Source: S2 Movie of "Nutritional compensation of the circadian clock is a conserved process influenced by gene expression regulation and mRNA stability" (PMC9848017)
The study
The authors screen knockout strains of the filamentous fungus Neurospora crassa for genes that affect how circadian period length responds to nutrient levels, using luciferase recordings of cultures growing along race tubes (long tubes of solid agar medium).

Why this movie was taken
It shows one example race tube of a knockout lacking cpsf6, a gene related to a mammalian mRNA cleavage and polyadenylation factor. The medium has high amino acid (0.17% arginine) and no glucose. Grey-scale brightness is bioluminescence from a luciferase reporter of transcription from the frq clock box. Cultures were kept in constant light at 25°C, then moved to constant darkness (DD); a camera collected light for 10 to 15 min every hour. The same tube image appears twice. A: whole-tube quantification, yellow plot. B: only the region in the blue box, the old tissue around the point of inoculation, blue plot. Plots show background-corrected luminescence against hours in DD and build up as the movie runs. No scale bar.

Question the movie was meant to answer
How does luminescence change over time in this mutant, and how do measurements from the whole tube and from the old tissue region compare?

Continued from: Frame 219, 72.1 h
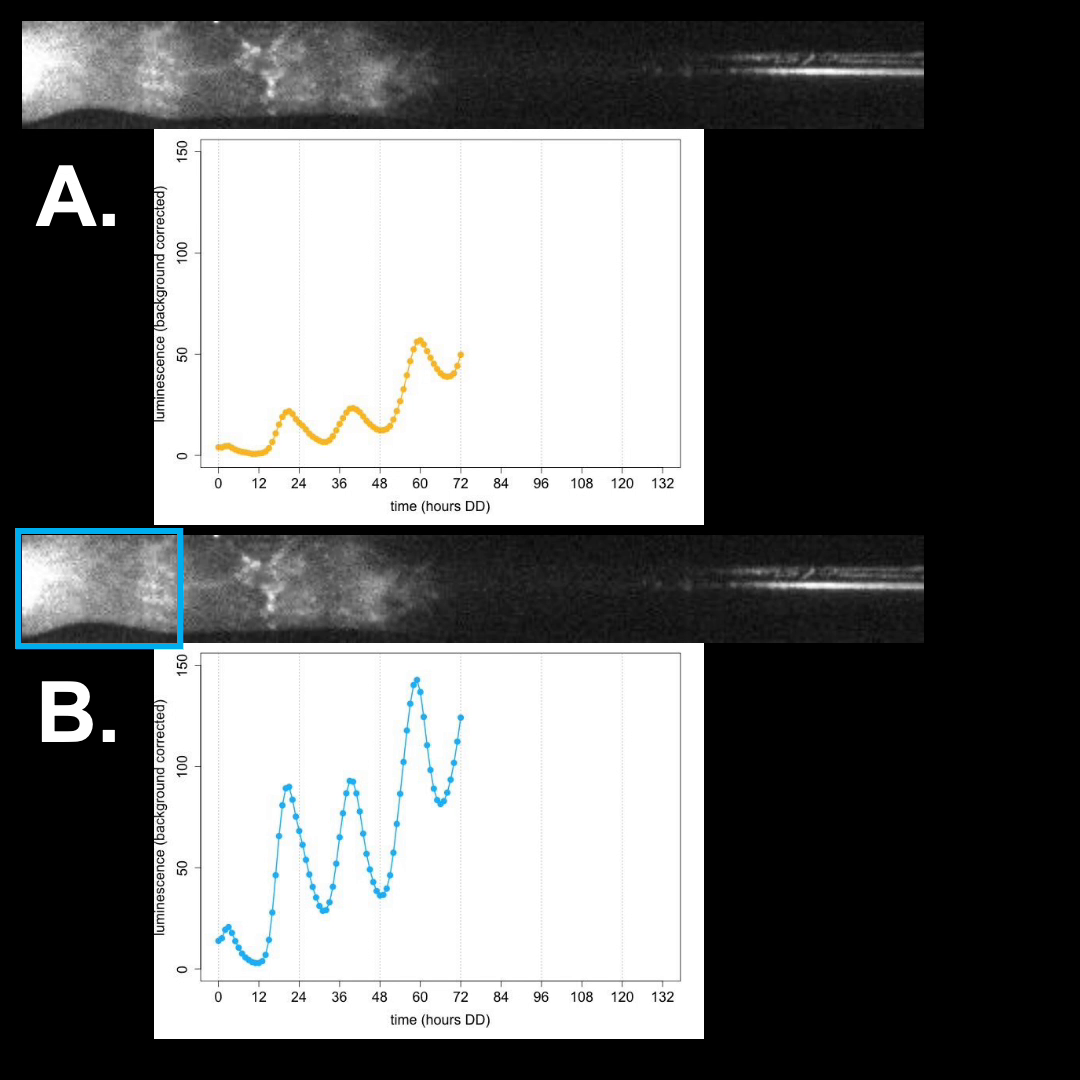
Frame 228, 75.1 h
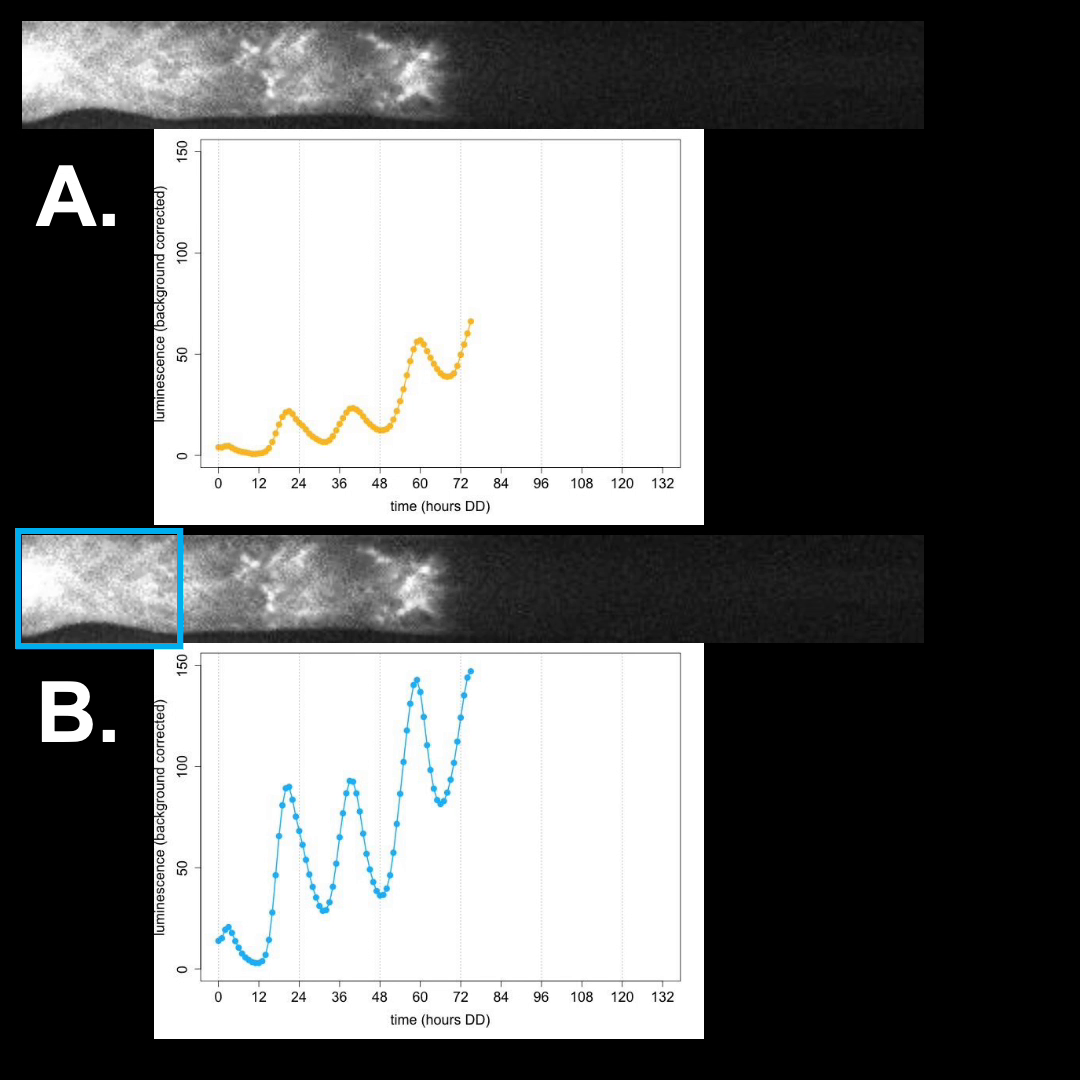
The mutant's fourth activation phase is nearing its crest in the oldest hyphae while younger hyphae are still climbing. Old-tissue light rises from about 124 to 147, just past the third peak, but the hourly gains shrink from about 11 to 2-3, as expected if newly made FRQ is beginning to restrain the White Collar Complex. The whole tube keeps gaining about 5 per hour (50 to 66), consistent with later-phased tissue outside the box.

The front brightens most conspicuously: bright branching strands appear there at 73-75 h, well ahead of the earlier sets. Those emerged near 36 and 55 h, so three sets have now formed about one cycle apart, each as the front's promoter activity rises. This strengthens the idea of clock-timed aerial hyphae or conidial bands, although locally dense hyphae entering high promoter activity could look similar.

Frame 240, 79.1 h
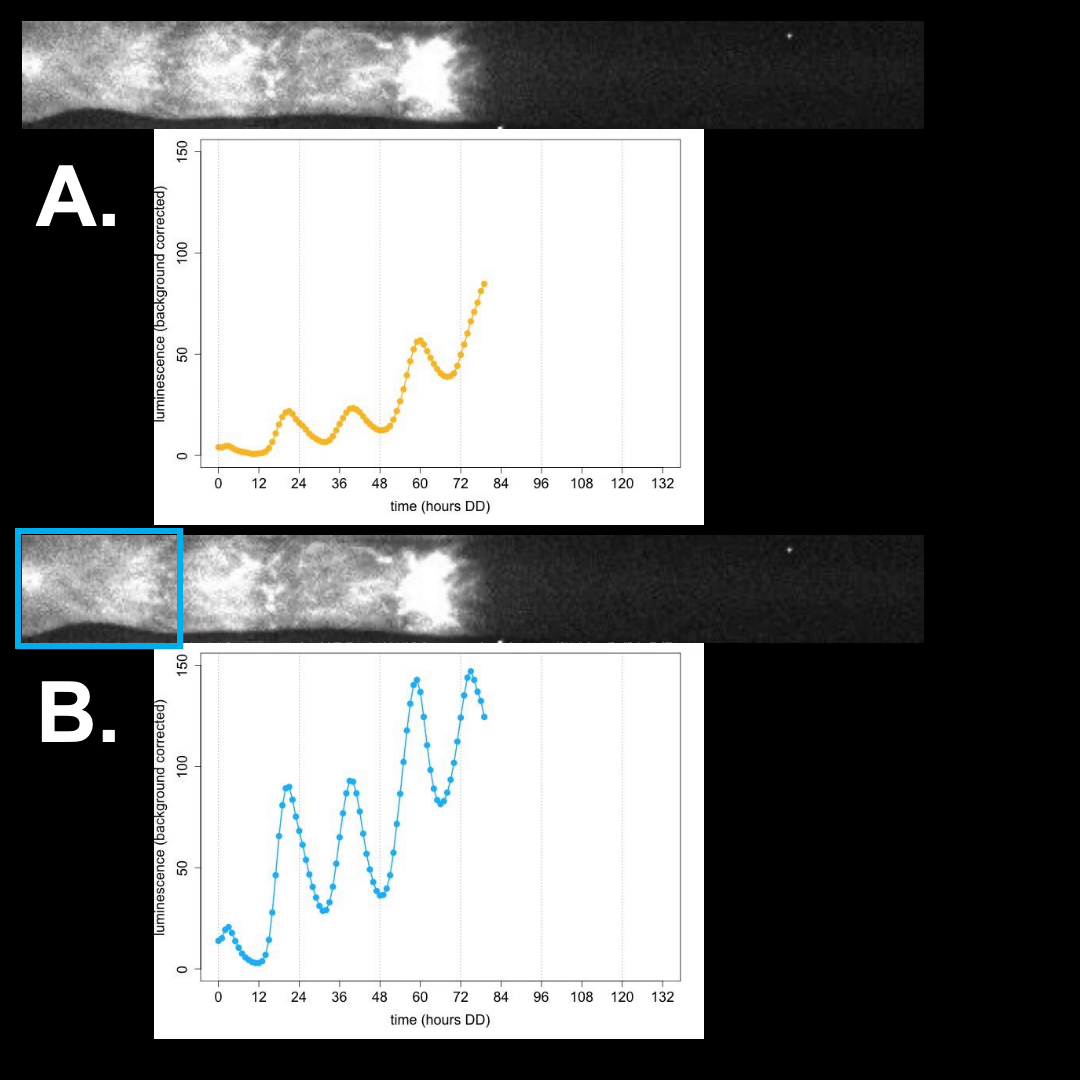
The mutant's oldest hyphae have re-entered repression while younger tissue is still activating, so for the first time since early in the run the two traces clearly move in opposite directions. Old-tissue light peaks near 147 at 75 h and drops to about 125, as FRQ probably inhibits the White Collar Complex again; the whole tube climbs from 66 to 85. The inoculum dims as hyphae just outside the box brighten, supporting the age-related phase gradient. About two thirds of the tube's light now comes from outside the box, so the whole-tube trace mainly reports younger hyphae.

At the front, the branching strands fill into a dense, intensely bright patch, and fine hyphae extend beyond it. Such rapid local brightening probably combines high promoter activity with thickening, perhaps aerial growth; the patch is saturated, so its structure is lost.

The old tissue's latest peak came only about 16 h after the third, bringing its average interval down to about 18 h. The whole tube is still rising 19 h after its own third crest, though its last hourly gain is the smallest of the recent climb (about 3). The two regions are therefore separating in period as well as phase, or growth is delaying the later crest.

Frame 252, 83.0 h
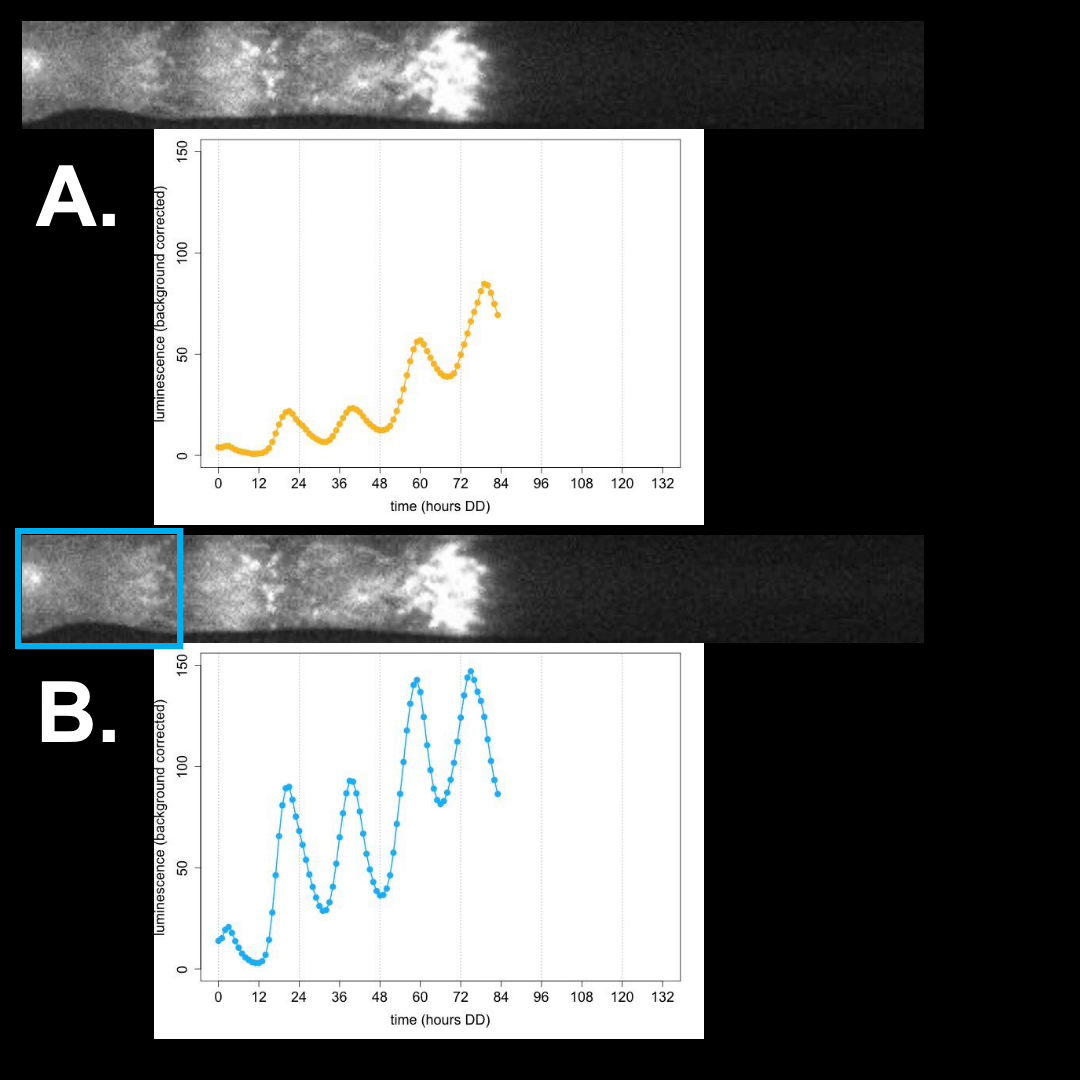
The younger hyphae have now joined the older ones in repression, so the whole-tube trace finally turns: it crests near 85 at 79-80 h and falls to about 69. Old-tissue light keeps dropping, from about 125 to 86, but the last hourly loss is smaller, suggesting the trough is near. The inoculation point already stands out as a bright spot, perhaps the oldest hyphae starting to reactivate first, as in earlier cycles.

Dimming moves through the tissue toward the front. Hyphae just outside the box fade, and the rear of the dense patch thins into lace while its leading side stays bright. As saturation eases, the patch resolves into branching clumps, fitting dense or aerial growth, though conidia remain unproven.

The whole tube crested about 4 h after the old tissue, roughly 19-20 h after its own third peak versus about 16 h in the box. New growth alone does not explain this, because hyphae just outside the box, already present last cycle, themselves crested near 60 h and again near 80 h. A phase lag that widened from about 2 h to 5 h suggests that the inoculum's local rhythm is running faster than that of younger tissue.

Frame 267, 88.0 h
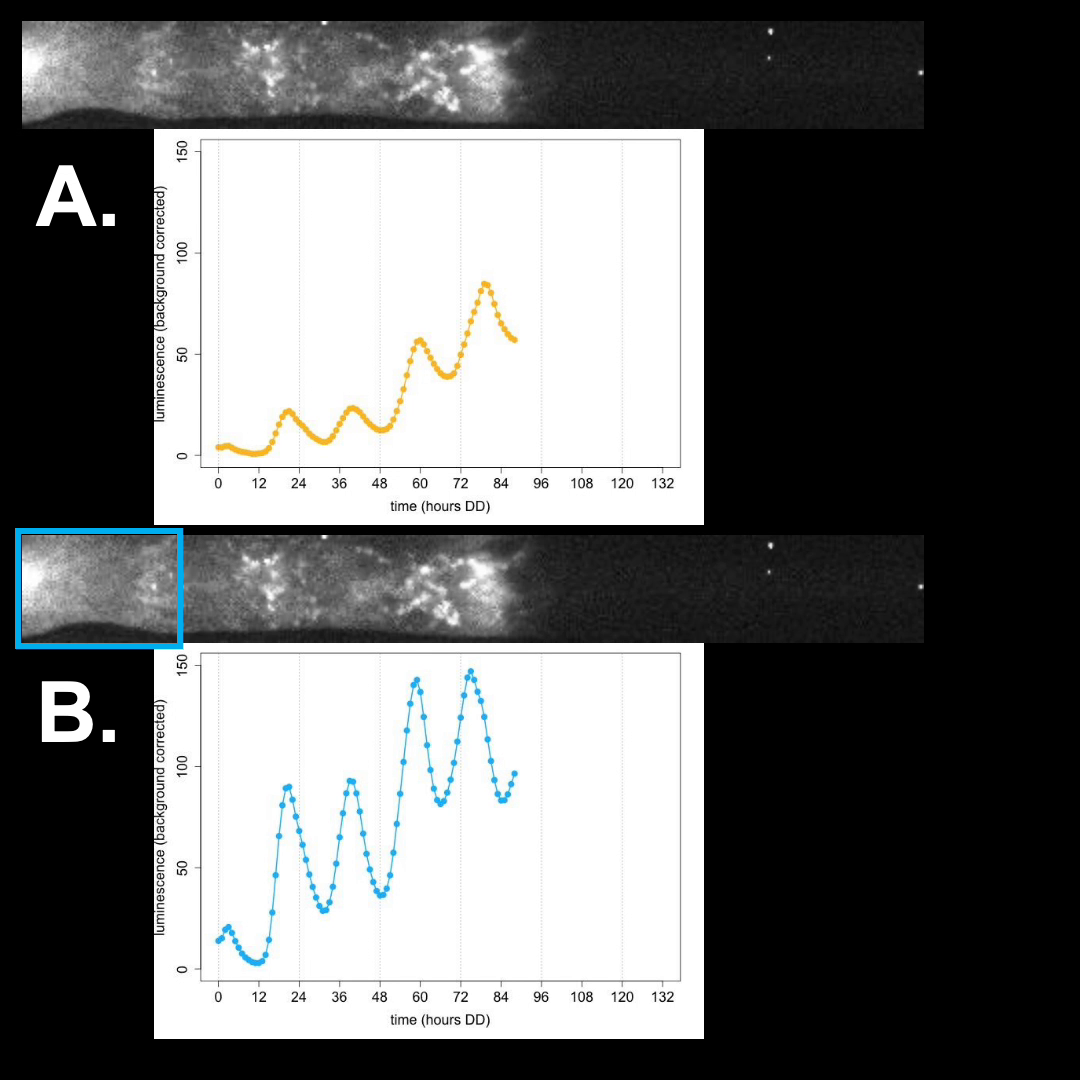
The mutant's oldest hyphae have passed their fourth repression trough and begun a fifth activation, while younger tissue remains repressed. Old-tissue light bottoms near 83 at 84-85 h and climbs to about 97. The inoculum brightens first and its glow spreads outward, leaving the far side of the box dim, which supports older hyphae running ahead. Probably FRQ has become inactive there, freeing the White Collar Complex. The last three trough intervals are about 17-18 h, so the roughly 16 h peak interval need not mean a speeding clock.

This trough nearly equals the previous one (about 82), and the last two peaks also match, suggesting that old-tissue biomass has levelled off.

The whole tube still falls, from about 69 to 57, but is flattening as old tissue rises against fading young tissue. The dense patch dims to separate clumps, brightest at its leading side, while hyphae extend ahead. The earlier clumps stay brighter than their dim surroundings, favouring locally dense growth over clock phase alone.

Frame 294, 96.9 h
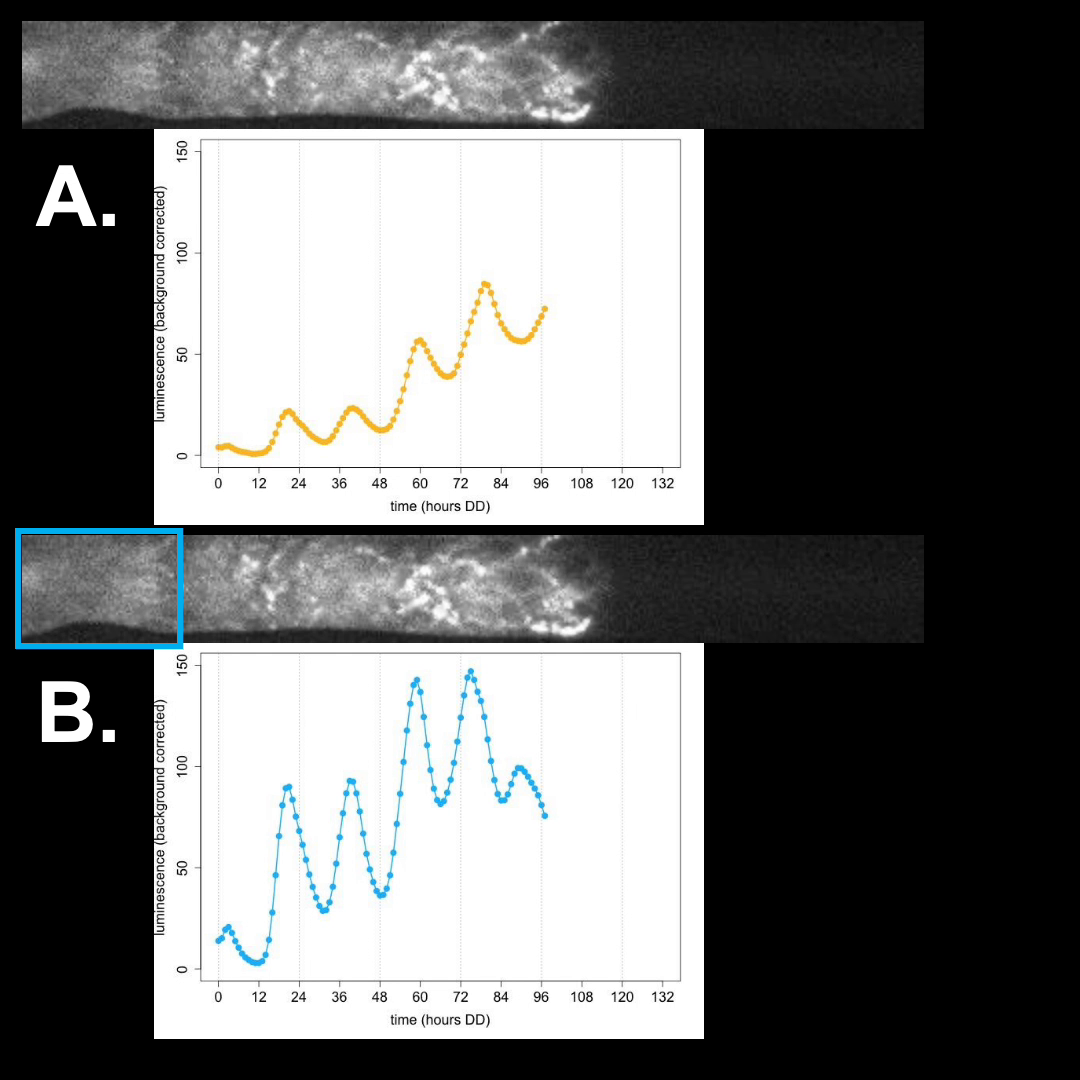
The mutant's oldest hyphae fire only a weak fifth activation before dimming again. Old-tissue light crests near 99 at 89-90 h, a rise of about 16 rather than the previous 65, then falls to about 75, below the last two troughs. The inoculum fades while the outer side of the box stays brighter, so out-of-phase hyphae probably blunt the peak. The falling baseline also suggests waning output, perhaps from nutrient or luciferin depletion or ageing. The peak came only 14-15 h after the fourth, but a damped, mixed-phase crest is a poor measure of period.

Younger tissue does the opposite, lifting the whole tube from a trough near 56 at about 90-91 h to 72. That trough came 22-23 h after the previous one, whereas fixed patches outside the box bottomed about 19-20 h apart, so spread of later-phased hyphae probably stretches the whole-tube interval.

The front advances, and a fourth set of bright strands appears there from about 93 h. Sets at roughly 36, 55, 74 and 93 h strengthen the case for clock-timed dense or aerial growth.

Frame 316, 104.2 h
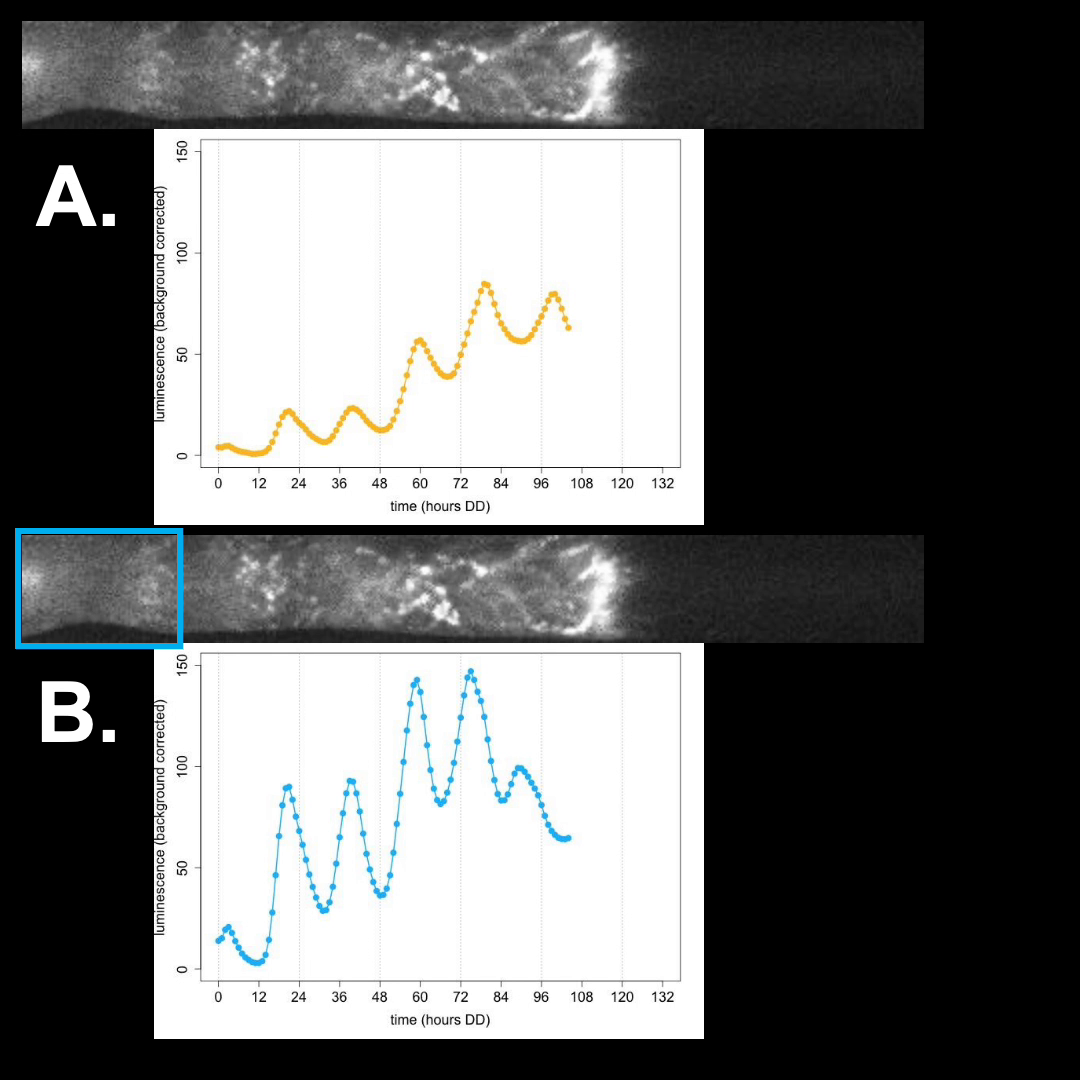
The younger mycelium has now entered repression, while the oldest hyphae are just leaving it. Whole-tube light crests near 80 at about 100 h and falls to 63. Old-tissue light bottoms near 64 at 102-103 h and barely turns upward, with a glow returning at the inoculum. FRQ is probably becoming inactive there while it still restrains the White Collar Complex in hyphae nearer the front.

The old-tissue trough came about 18 h after the last, matching earlier troughs and suggesting that the 14-15 h peak interval was distorted by damping and mixed phases. The whole tube again shows about 20 h between crests, and fixed patches outside the box also crested near 80-81 and 100-101 h, so this is a local rhythm and not only a product of growth. The tube's crest is lower than the previous one (85) for the first time, but the dimming old tissue accounts for that: light from outside the box, now about four fifths of the total, was still slightly higher than at the last crest.

At the front, the fourth set of strands fills into a dense, bright band across the tube as hyphae behind it dim. Earlier sets persist as clumps against that fading background, again favouring dense, possibly aerial growth, laid down rhythmically.

